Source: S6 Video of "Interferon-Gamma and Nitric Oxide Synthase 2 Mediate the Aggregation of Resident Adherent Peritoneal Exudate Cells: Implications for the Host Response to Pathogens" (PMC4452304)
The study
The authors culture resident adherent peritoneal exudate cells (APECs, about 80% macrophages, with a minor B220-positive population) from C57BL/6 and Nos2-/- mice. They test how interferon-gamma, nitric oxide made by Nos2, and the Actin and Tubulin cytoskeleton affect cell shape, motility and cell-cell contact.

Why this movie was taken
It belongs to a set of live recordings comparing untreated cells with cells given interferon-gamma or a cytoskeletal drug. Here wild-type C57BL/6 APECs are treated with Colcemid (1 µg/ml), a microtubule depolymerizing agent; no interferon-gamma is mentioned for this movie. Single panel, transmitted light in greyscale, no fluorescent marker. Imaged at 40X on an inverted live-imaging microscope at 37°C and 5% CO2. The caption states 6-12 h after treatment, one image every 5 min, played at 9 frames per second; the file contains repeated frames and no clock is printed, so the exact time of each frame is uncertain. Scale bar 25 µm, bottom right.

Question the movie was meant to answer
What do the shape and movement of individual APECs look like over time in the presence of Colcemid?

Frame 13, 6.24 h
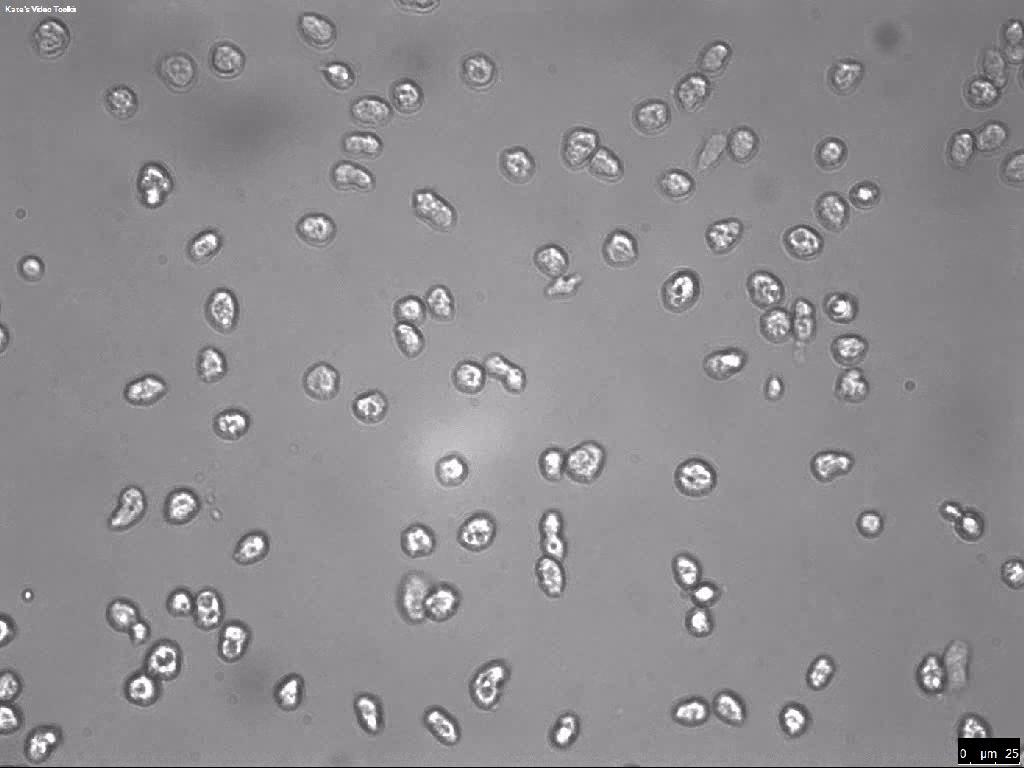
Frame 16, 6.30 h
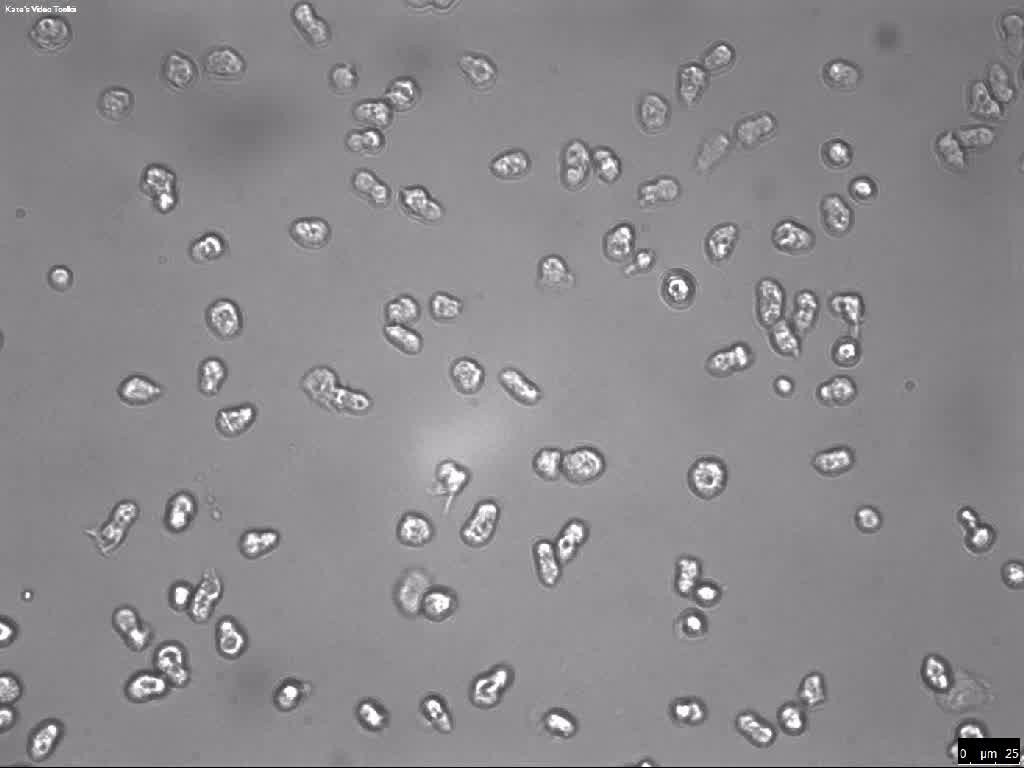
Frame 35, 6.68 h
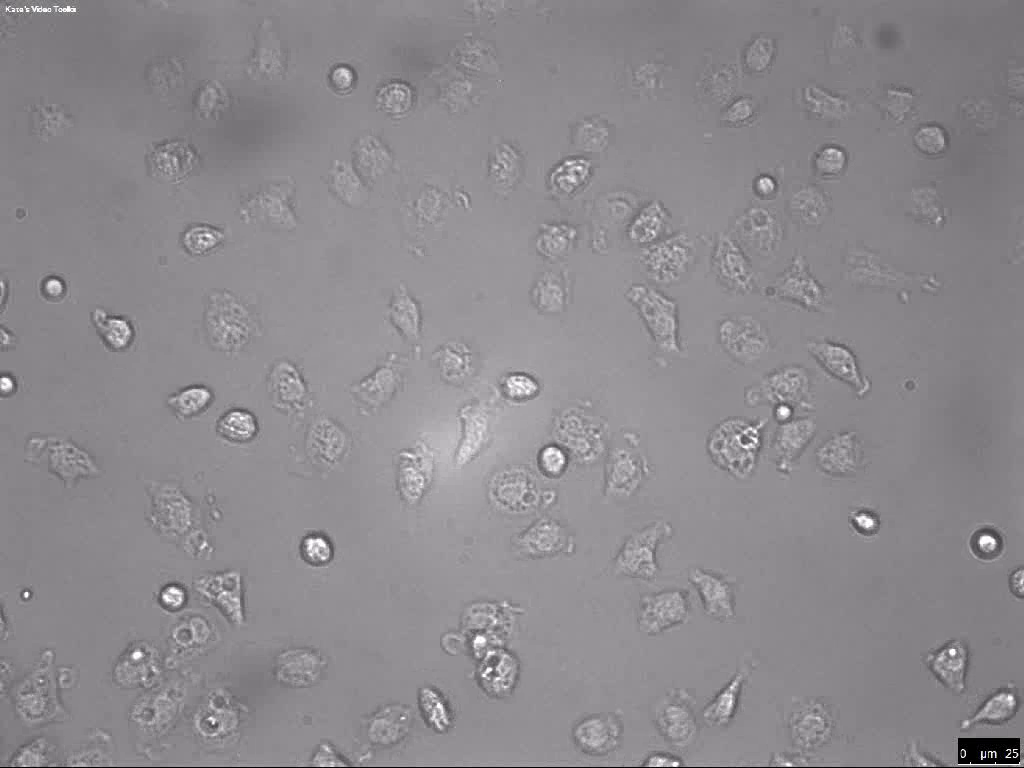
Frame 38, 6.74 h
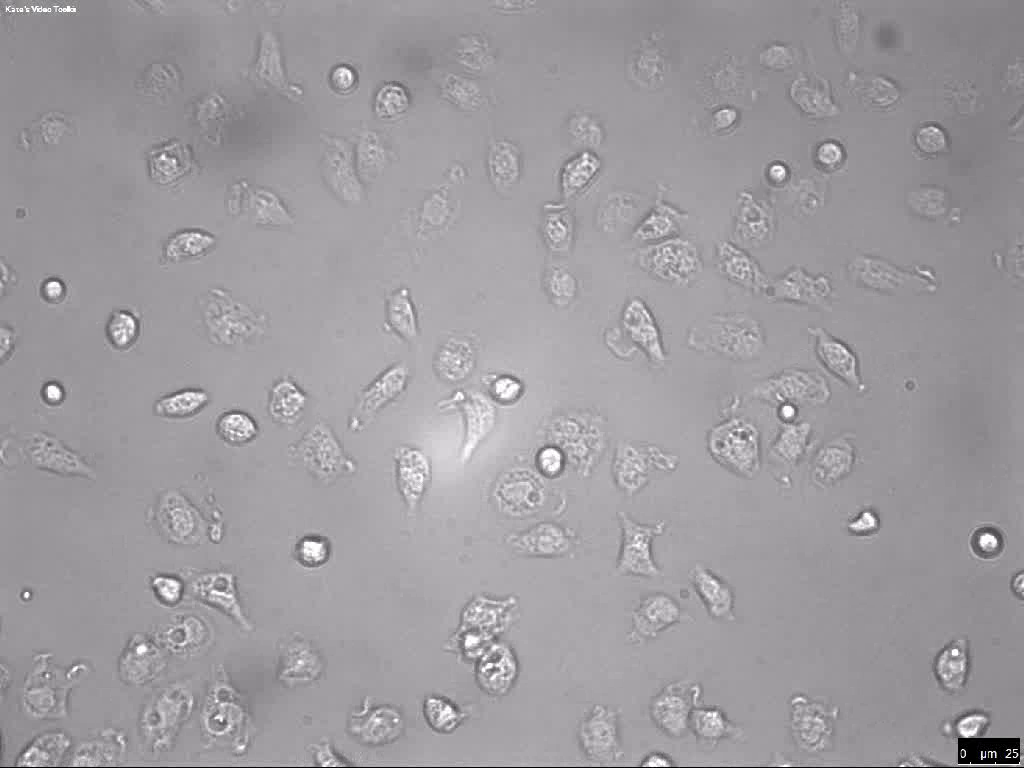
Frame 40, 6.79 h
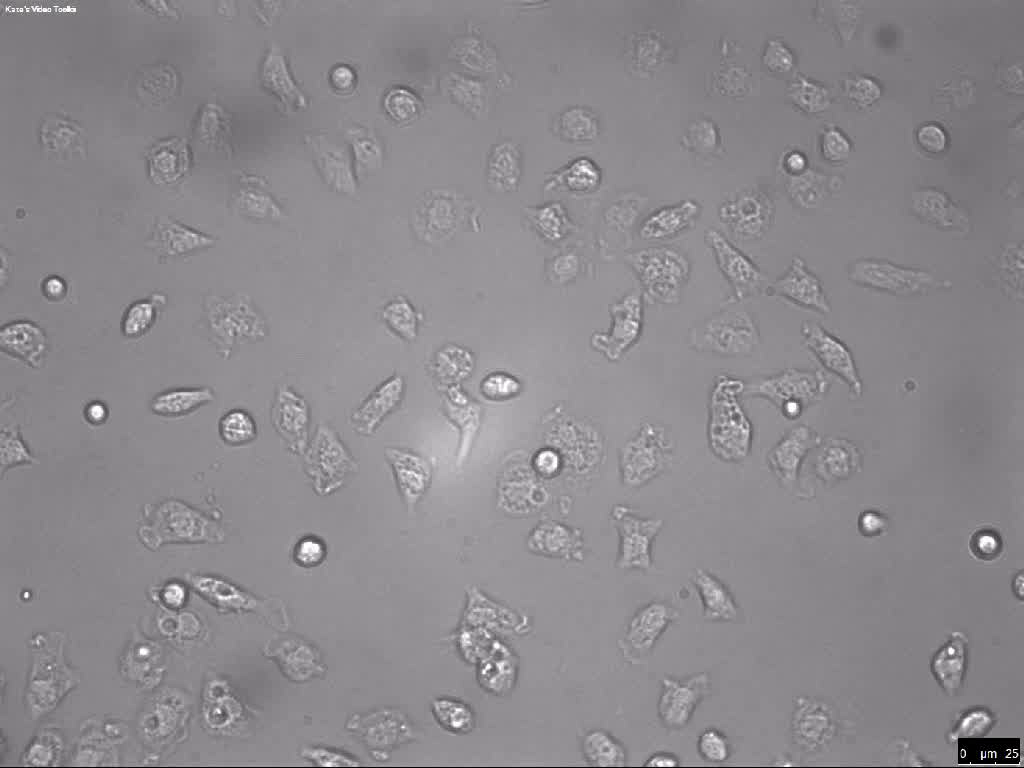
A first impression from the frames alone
Most macrophages switch from compact to flat within three or four images. Frames: nearly all cells are compact and refractile at 6.30 h. At 6.34 h only some have flattened, and by 6.50 h most are thin ruffled sheets. A minority stay bright and sharply outlined, which argues against a focus change. Established knowledge: attachment-driven spreading usually varies from cell to cell, and at a nominal 6 h or more in drug it should not be just starting. Inference: the cells may share a trigger (temperature or CO2 recovery, medium change, a soluble signal), or contractility may cross a threshold. If so, the early compact state was not a Colcemid effect. My notes say the untreated and cytochalasin D recordings do not open with such a step.

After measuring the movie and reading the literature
Colcemid-treated peritoneal cells flatten together early in filming
In one recording of mouse peritoneal cells in Colcemid, 33 of 48 followed compact cells turned into thin ruffled sheets within about three or four consecutive images soon after filming began; what set them off was not tested.

What caused the step cannot be tested here: there is one Colcemid movie, no vehicle movie at the same stage and no log of temperature, CO2 or handling.

What is seen is firm. For five distinct images nearly every cell is compact, bright and haloed. Then 33 of 48 tracked compact cells turn into thin ruffled sheets, with onsets spanning 3.2 images; none switches in the first four intervals. The compact fraction in the field falls from 0.92 to 0.20 and does not fall further. Spread area roughly doubles once the halo is excluded. Cells change one by one beside sharply outlined neighbours, and the order shows no relation to position or neighbour. The cells carry no marker, so the 15 that stay compact could include the B220-positive minority; this is untested.

Some results weigh against the cleanest version. The 15 non-switchers also dimmed, to a median 0.76 of their starting contrast, several near the cut-off. My definition of a switcher excludes late switches, which narrows the measured spread. The halo-inclusive area did not change. And compact cells return, from 0.20 to 0.77 by the end.

Minutes are uncertain. The caption says 5 min per image, but sibling S4 prints 2.5-min steps, so the onsets span about 8 or 16 min.

None of the five other movies has the sharp step (four measured, one by eye). S4 flattens slowly and S3 dips and recovers. This counts against a routine mounting effect, unless only this dish was cooled or handled; it equally fails to show a drug effect, because the Colcemid condition has a single movie.

The reader's argument that independent cells should not start spreading together at six hours in drug is sound: in fibroblasts, microtubule loss makes the delay long and scattered, 80+/-113 min. A shared change at the start of filming is my leading inference, at 45%; cooled T cells offer a precedent for temperature-gated rounding. Mislabelled time is next (25%), then a Colcemid-specific contractile release (18%), suggested by lobed cells just before flattening but unmeasured.

The paper already reports that Colcemid flattens these cells, citing this movie; Fig 8 does not plot shape over time, and S1 File Fig. D could be read only by its legend. New is only that flattening begins abruptly and partly reverses. That is mainly a caution about using this movie as a steady picture of Colcemid-treated cells. A vehicle dish given the same logged temperature or medium pulse would decide.

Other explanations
(1) Mislabelled time: filming starts near plating, wash or drug addition, 25%. For: sibling S4's clock contradicts its caption. Against: Methods state 6 h pretreatment; fibroblasts without microtubules start spreading after a scattered 80+/-113 min (PMC6310885).
(2) Colcemid-specific contractile release, 18%. For: only the Colcemid movie has the step (1 of 1, against 0 of 5), and cells become lobed just before. Against: does not itself explain synchrony; contractility not measured.
(3) Secreted signal, 7%. No wave or neighbour effect (n=33, weak), but a well-mixed signal would leave none.
(4) Focus, display or splice as the main cause, 3%. Against: cell-by-cell change and ruffles. For a minor contribution: non-switchers also dimmed to 0.76.
About 2% other.

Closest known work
Nearest opened: PMC4452304, the same movie, reporting flattening under Colcemid; left as new is only its timing (abrupt onset in 33 of 48 cells) and the later return of compact cells. PMC6310885 (opened passages): fibroblasts, fast spreading phase 5-20 min with 2-4-fold area, like the 2.3-fold here; microtubule-free cells start after 80+/-113 min, unlike the tight onset here. PMC13147160 (opened passages): D10 T cells round in the cold and ruffling at 37 C; no macrophages, no Colcemid, no synchrony of spreading on rewarming in the passages read. PMC4305281 (opened passages): peritoneal macrophages spread over the first hours after plating; no synchronous step in the passages read. PMC2705188 (abstract only): microtubule loss raises contractility through RhoA.

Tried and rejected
Main-cause focus change, illumination jump, splice. Spatial wave or neighbour recruitment: negative, n=33. Halo-inclusive area showed no increase; the halo inflates compact cells, so a halo-excluded area was used, after seeing that failure. A check ran out of memory; a check returned nothing. S1 early frames segmented poorly (n 5-57) and are not relied on; S2 was not measured. Ten searches were used without a direct match for synchronous macrophage spreading; older literature is thinly covered.

